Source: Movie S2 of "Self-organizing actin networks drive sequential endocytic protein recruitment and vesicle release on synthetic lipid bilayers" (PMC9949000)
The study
The authors coat microbeads with a supported lipid bilayer, attach purified budding yeast WASP (Las17), and place them in cytoplasmic extract from Saccharomyces cerevisiae to test which parts of the endocytic machinery work outside the cell.

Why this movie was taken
It follows one WASP-coated bead, with no living cells in view. The extract comes from yeast expressing Bzz1-GFP (green; Bzz1 is a WASP-binding regulatory protein) and Sac6-RFP (magenta; Sac6 is yeast fimbrin, which binds actin filaments and serves as the actin network marker). The lipid itself is not shown in a colour. No drug is mentioned. Single panel: a 3D rendering of a confocal substack, one time point every 57 s; the printed clock (min:sec) is time since extract was added and runs from 80:0 to 147:8. Many video frames are repeats. The three white bars joined at a corner appear to be the scale bars, 5 µm each.

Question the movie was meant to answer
When and where on the bead does each of the two proteins appear, and how do their timing and position compare?

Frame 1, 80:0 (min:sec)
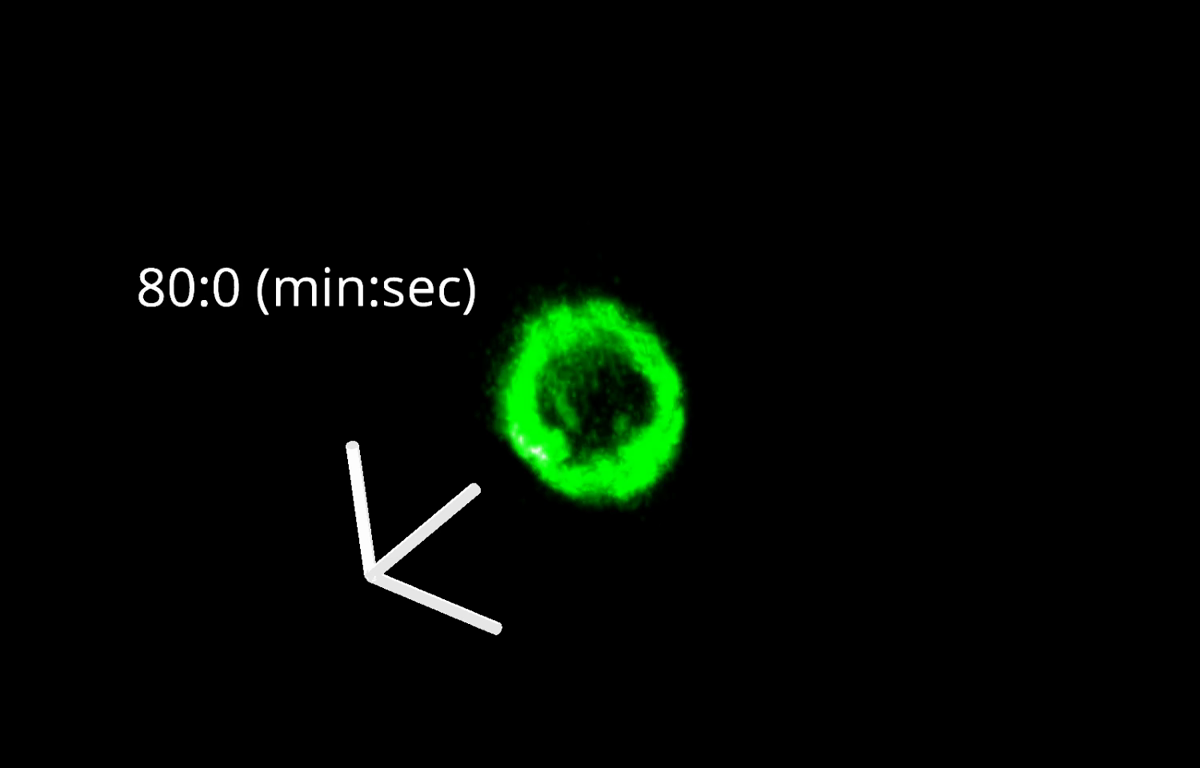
This is the actin-assembly step of yeast endocytosis rebuilt on a bead. The lipid bilayer stands in for the plasma membrane, purified Las17 supplies the nucleation-promoting factor, and the extract supplies everything else. In cells, Las17 activates the Arp2/3 complex to grow branched actin, which Sac6 crosslinks into a network stiff enough to help bend the membrane against turgor. Bzz1, an F-BAR protein, can bind membrane, and its SH3 domains bind Las17's proline-rich region; biochemical work suggests it helps relieve inhibition of Las17. The experiment asks whether regulator and network arrive together or in sequence, and whether Las17 spread over a whole surface produces actin everywhere or only at certain sites.

At 80 min, Bzz1 has already been recruited around the bead, forming a nearly continuous but uneven shell about a solid core that excludes protein. Its recruitment therefore began before this movie. Sac6 is detectable only as a few small specks at one place on the shell, where it overlaps Bzz1, so a crosslinked network is probably just starting there. Widespread Bzz1 is thus not accompanied by widespread actin. Sac6 below the display threshold elsewhere can't be excluded, and the saturated Bzz1 signal hides finer differences in its density.

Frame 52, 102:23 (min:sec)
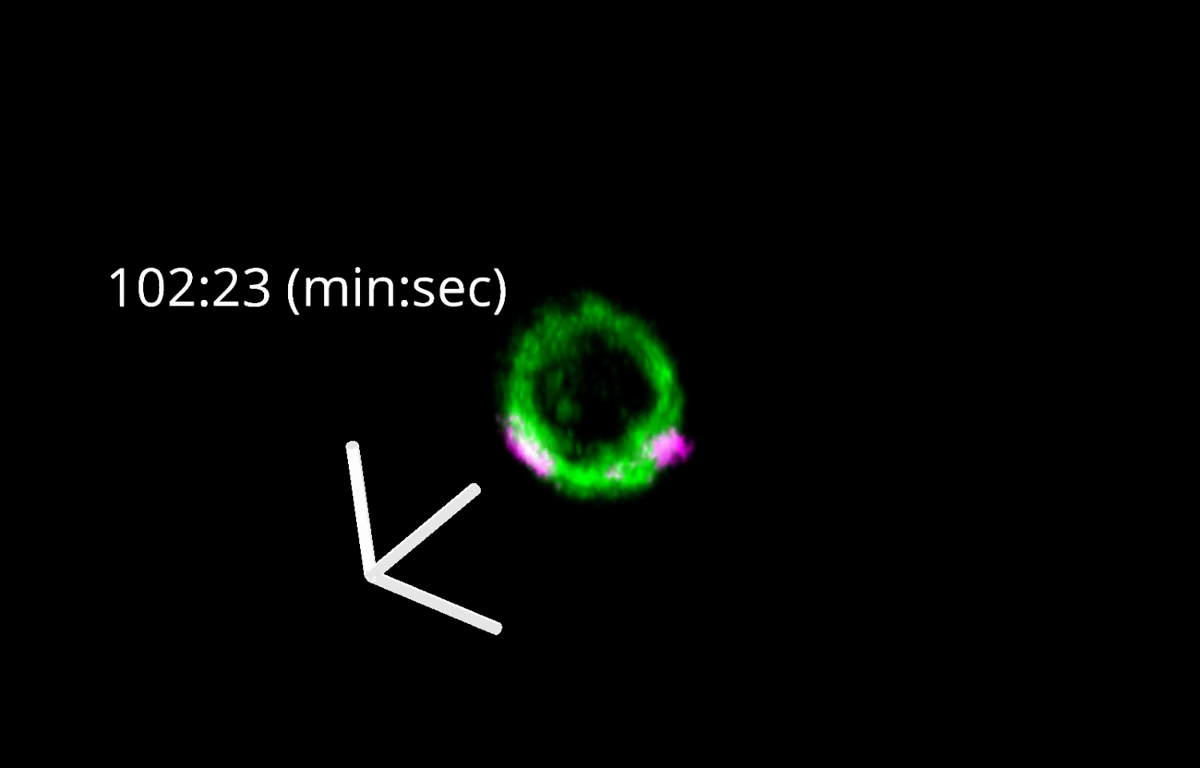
Actin assembly is now establishing itself at a few discrete sites while the rest of the Bzz1-covered surface stays without detectable network. Sac6 builds up where its first specks lay, joining into one elongated patch by about 86 min that more than doubles in area by 102 min. A second site appears briefly near 86 min, is lasting from about 90 min and expands most by 102 min, with small specks between the two by about 100 min. Such local growth fits Arp2/3 branching, which needs existing filaments (PMC9168731) and so reinforces itself once started. What picks the sites is not shown, but both arise in the half of the shell where Bzz1 was already brighter, so denser Las17 there may favour them.

Each patch overlaps Bzz1 at its inner side but extends beyond the shell, most clearly at the second site. This is the arrangement expected if Las17 nucleates filaments at the membrane and new growth pushes older, crosslinked network outward, though filament turnover isn't visible here.

Bzz1 meanwhile dims, steeply at first, and more on the side away from the patches: about a quarter to a third is lost there between roughly 85 and 100 min, against a tenth at the first patch. Photobleaching could explain an overall loss; the unevenness hints at dissociation or redistribution as well. More Bzz1 is therefore not needed for Sac6 to accumulate.

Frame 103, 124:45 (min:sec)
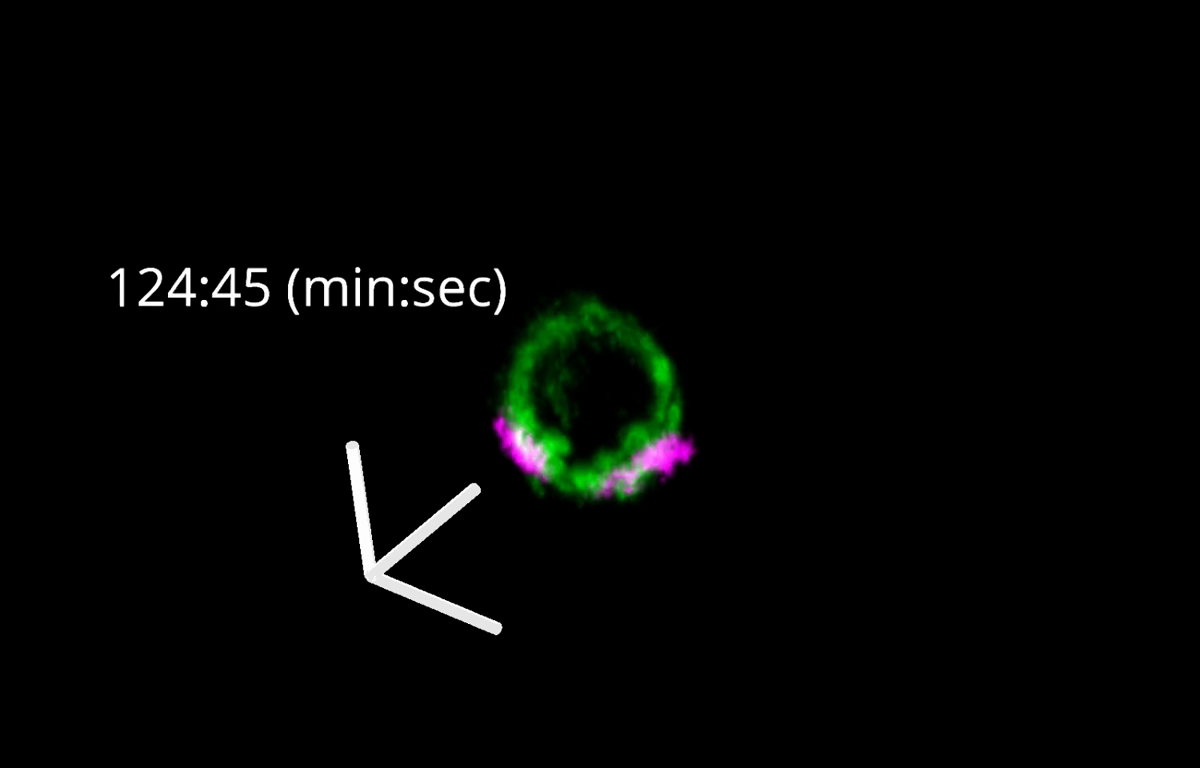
Actin growth is now concentrated at the second site, which spreads along the surface and thickens, rather than at new places. The specks between the two patches enlarge, link loosely to the second patch by about 113 min, and by 125 min form with it a thicker, nearly continuous Sac6 band carrying about 60% more signal than at 102 min. The first patch makes no net gain, and the opposite side still shows no Sac6. Both sites dim near 110 min and largely recover by 113 min; because they do so together, a focus change is likelier than disassembly. The band strengthens the idea of self-reinforcing assembly, probably because filaments at a patch edge prime Arp2/3 branching on neighbouring Las17, though separate sites that grow and merge would look similar.

Sac6 still extends beyond Bzz1, which remains at the inner face, as expected if Bzz1 stays with membrane and Las17 while network builds outward. Bzz1 keeps dimming, now slowly, and remains brighter at the patches and in the gap between them. The lumpy inner shell beside them is unlikely to be membrane bending into a solid bead.

In cells, an actin patch lasts only tens of seconds, and in fission yeast its molecules exchange within 1 to 2 s (PMC6977972). Here the first patch has persisted for about 45 min, though filaments may still be turning over within it.

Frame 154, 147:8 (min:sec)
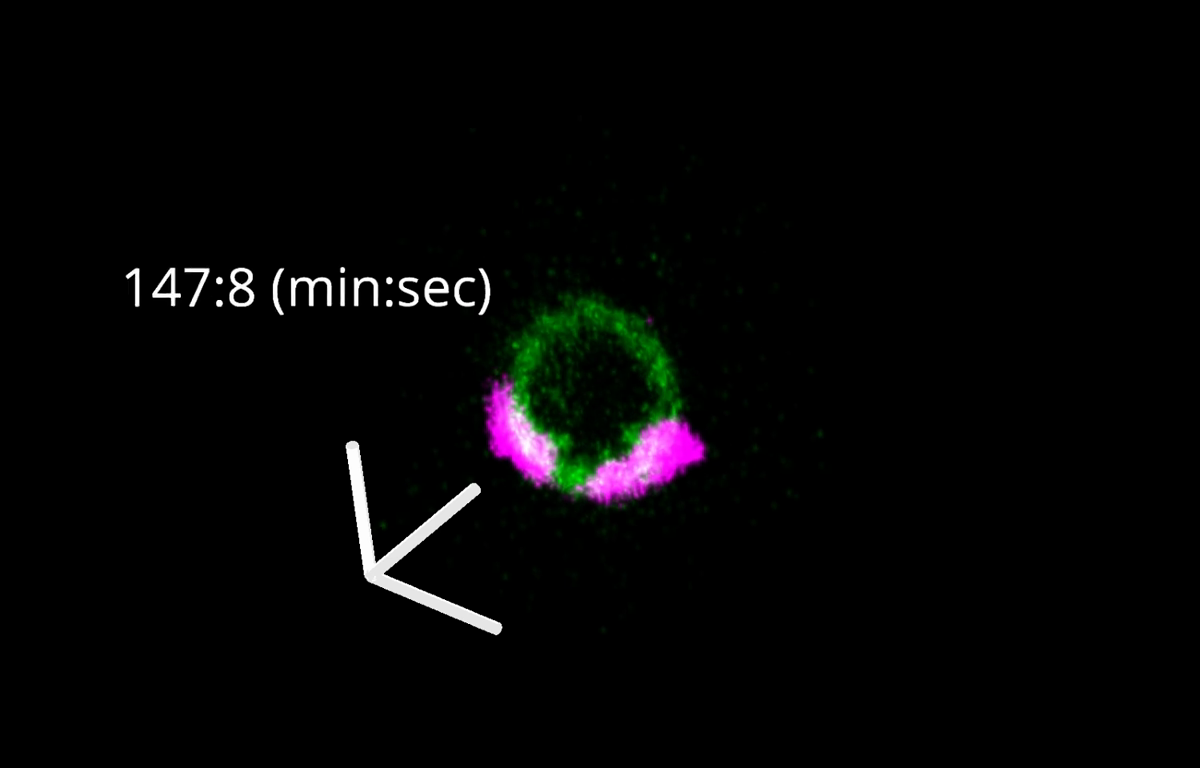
The actin networks enter their strongest growth yet, still without assembling at new sites. From about 125 to 139 min Sac6 rises by some two thirds in the first patch and doubles in the second, then dips briefly and ends only slightly higher. The first patch, which had lagged, now lengthens along the shell, away from the second. The second thickens into a wedge projecting about 0.6 µm beyond the Bzz1 shell, and a new outer arm grows around a Sac6-poor bay on its flank, nearly closing it by about 146 min. This fits continued Arp2/3 branching at the Las17 surface pushing older network outward, though Sac6 loading onto existing filaments could contribute, and saturation hides further increases in density.

Bzz1 fades by about a quarter to a third around most of the shell until 144 min, as much at the patches' inner faces as on the patch-free side. It fades least in the gap between them, where no clear Sac6 band forms. Bzz1 is therefore not sufficient to trigger detectable network there. A slight final brightening of Bzz1 peaks as scattered background specks appear, so it and the specks are probably noise, not recruitment or new assembly.

Overall, Bzz1 coats the surface first and broadly; Sac6 follows locally and extends outward. That order is compatible with Bzz1 helping activate Las17, but without a Bzz1-free bead it cannot show that Bzz1 is required.

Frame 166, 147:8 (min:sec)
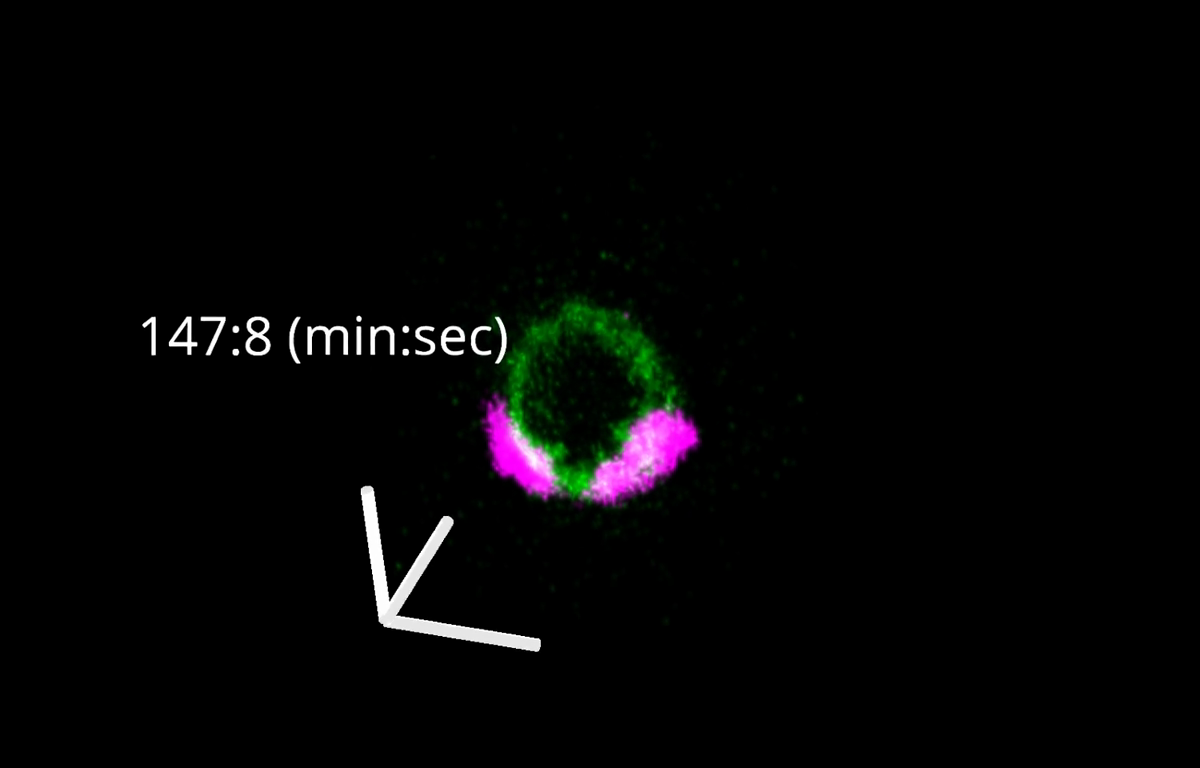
The system has not advanced here: the clock stays at 147:8 while the rendered bead turns, so small changes in patch outline or Bzz1 brightness are changes of viewpoint, not growth or loss.

The turn does test the layered arrangement. The first actin network still lies mostly outside the Bzz1 shell, with overlap confined to a narrower inner strip, so its outward extension is not just an effect of one viewing angle. This supports Bzz1 staying with Las17 at the membrane while the Sac6-crosslinked network builds away from it. In the second network, overlap now covers more of the wedge. Since no time has passed, this probably comes from Bzz1 and Sac6 at different depths lining up, so overlap here cannot be read as binding or as Bzz1 moving into the network.

The gap between the networks also persists, with Bzz1 but little Sac6, which makes a hidden thick actin bridge less likely, though the rotation is modest.

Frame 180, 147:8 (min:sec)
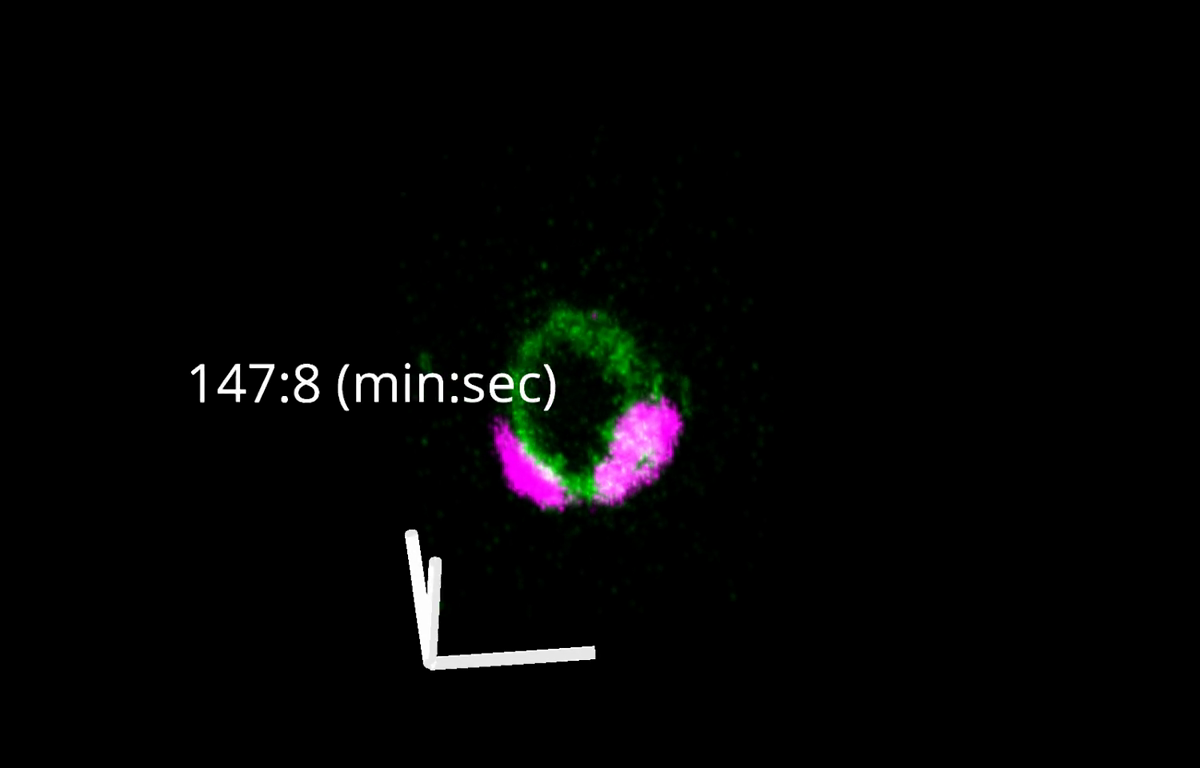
The reconstituted system is still held at 147:8, so neither actin assembly nor Bzz1 recruitment advances; the bead only turns further, and the narrowing of the Bzz1 shell is a change of viewpoint rather than membrane deformation.

From this angle the first Sac6 network remains a crescent outside the shell, with overlap limited to its inner edge. That again fits Bzz1 staying near the Las17-coated membrane while crosslinked actin extends outward. The gap between the two networks stays open and occupied by Bzz1, further supporting two separate networks here.

The second network now reveals a small Sac6-poor opening where Bzz1 signal shows through, so it is probably an uneven sheet or has a hole. It lies close to the bay that the outer arm was closing earlier, so incomplete merging of the growing network around that bay probably left it, though a local lack of nucleation could also contribute. Because only part of the bead's depth is rendered, actin elsewhere on its surface remains unknown.

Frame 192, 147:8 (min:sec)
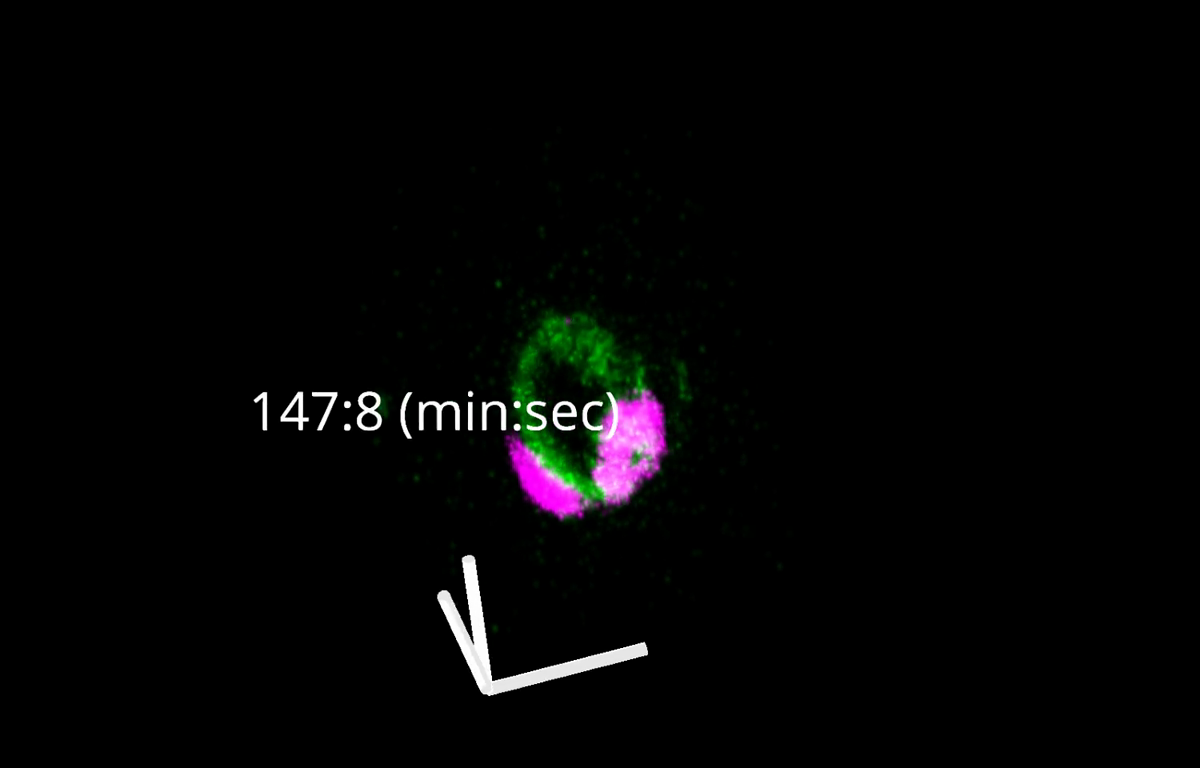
The reconstituted system is still held at 147:8, so no further actin assembly or Bzz1 recruitment is recorded. The first and second Sac6 networks draw closer and the Bzz1 shell narrows only because the bead turns. The gap between the networks is now a thin strip of Bzz1, which should not be read as patches merging.

The layering becomes clearer at the first network, where Bzz1 forms a distinct band lining the Sac6 crescent, with only a thin overlap. This again fits Bzz1 remaining by membrane-bound Las17 while crosslinked actin builds outward. The second network still overlaps Bzz1 broadly, probably because its Bzz1-lined face is seen more nearly head-on, although some Bzz1 within the network can't be excluded.

The small Sac6-poor opening in the second network persists through the turn and looks larger from here, making a real local gap in the actin more likely than a chance alignment. Incomplete closure of the earlier bay remains its likeliest origin, though this view cannot confirm it.

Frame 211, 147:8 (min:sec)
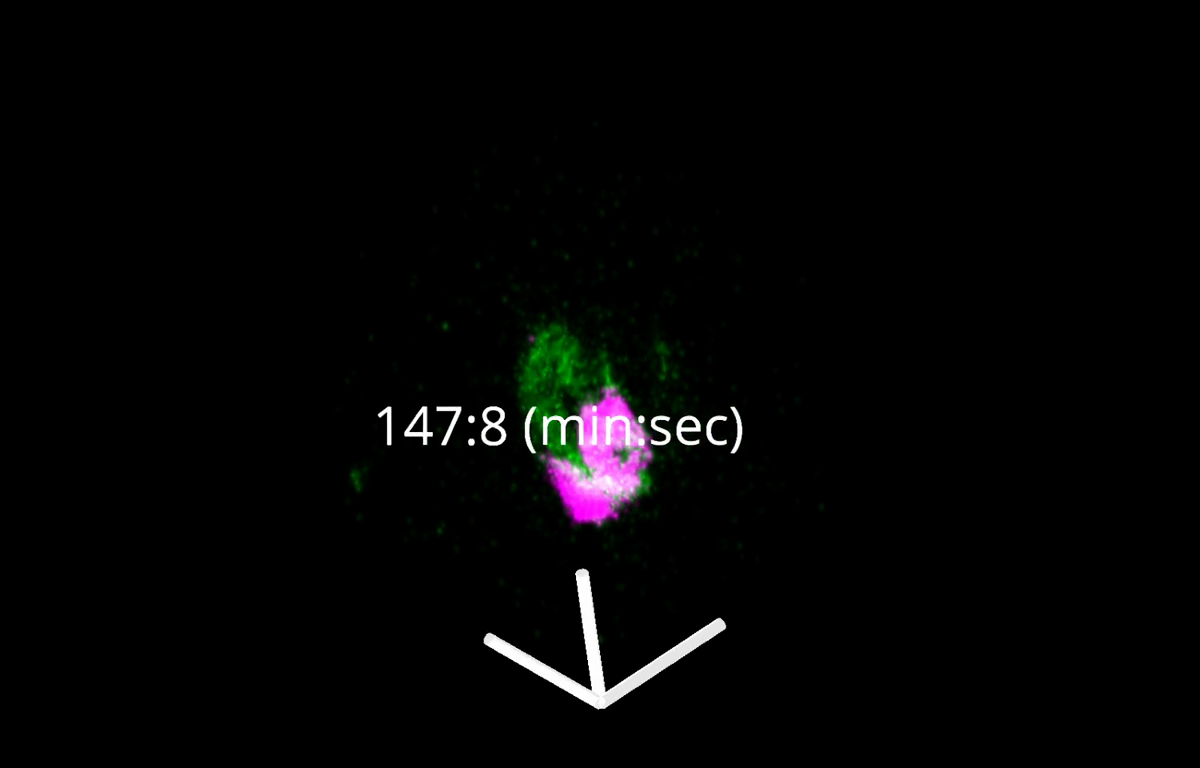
The reconstituted system is still paused at 147:8, so the two Sac6 networks have not fused. The turning bead carries one across the other in projection, and the Bzz1 strip between them disappears into a zone of strong overlap. Because that strip was visible from several earlier angles, the actin is best read as two networks, and this new overlap says nothing about Bzz1 binding or entering either one.

The first network still has a Bzz1-poor outer part, which again fits crosslinked actin extending away from membrane-bound Las17. A little Bzz1 now shows beyond the lower edge of the second network. It is probably shell at another depth, so this view cannot establish inside-outside order there. The Sac6-poor opening persists, strengthening the case for a real local gap in the actin. The dark core closes because the shell is seen more obliquely, not because Bzz1 fills it.

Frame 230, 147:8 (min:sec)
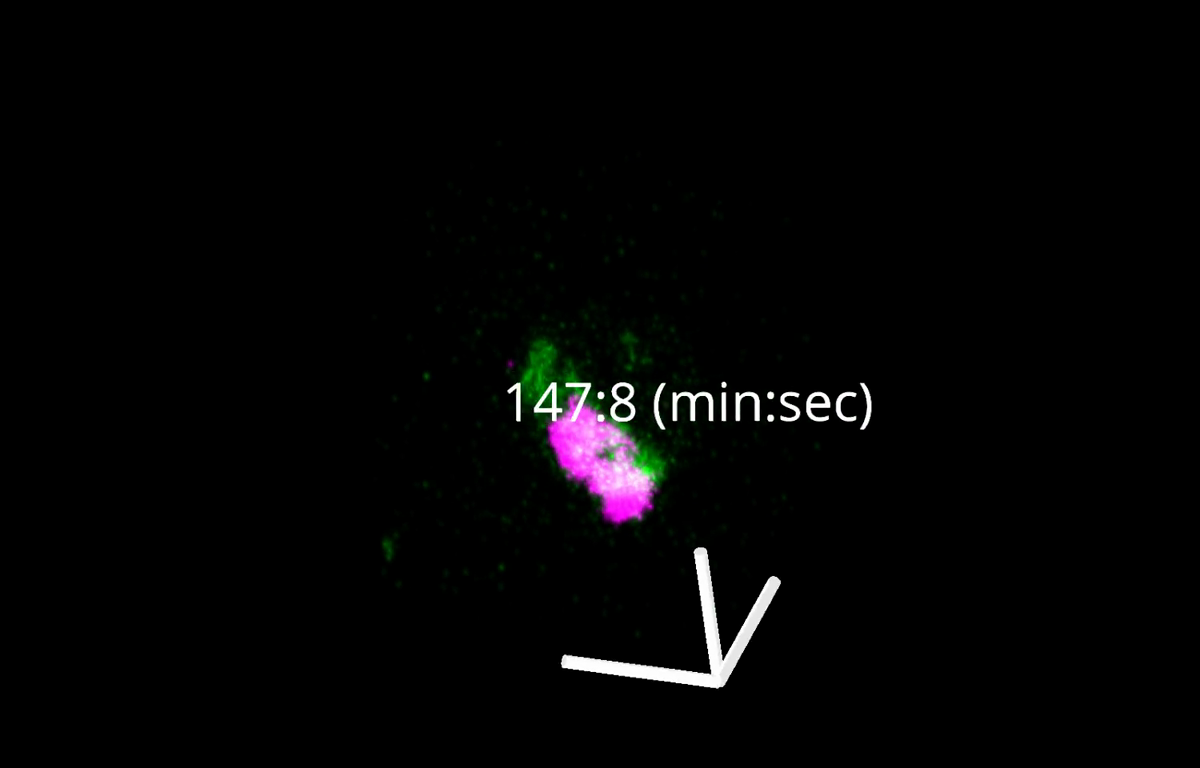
The reconstituted system remains stopped at 147:8, so the two Sac6 networks seeming to form one continuous bar is projection, not fusion or new assembly. The Bzz1 shell on the patch-free side likewise shrinks because it is seen more edge-on, not because Bzz1 dissociates.

The turn now gives a side view of the second network. Bzz1 emerges increasingly along one flank, while the opposite flank is mostly Sac6. This suggests that Bzz1 and actin are layered here too, rather than fully mixed as the earlier broad overlap might imply. It would fit Bzz1 staying by membrane-bound Las17 with crosslinked actin on the other side, but the bead surface is not shown, and confocal depth blur or a colour offset could distort the separation.

The first network keeps its Bzz1-poor outer tip. The Sac6-poor opening also persists, with Bzz1 showing through, further supporting a real local gap in the actin.

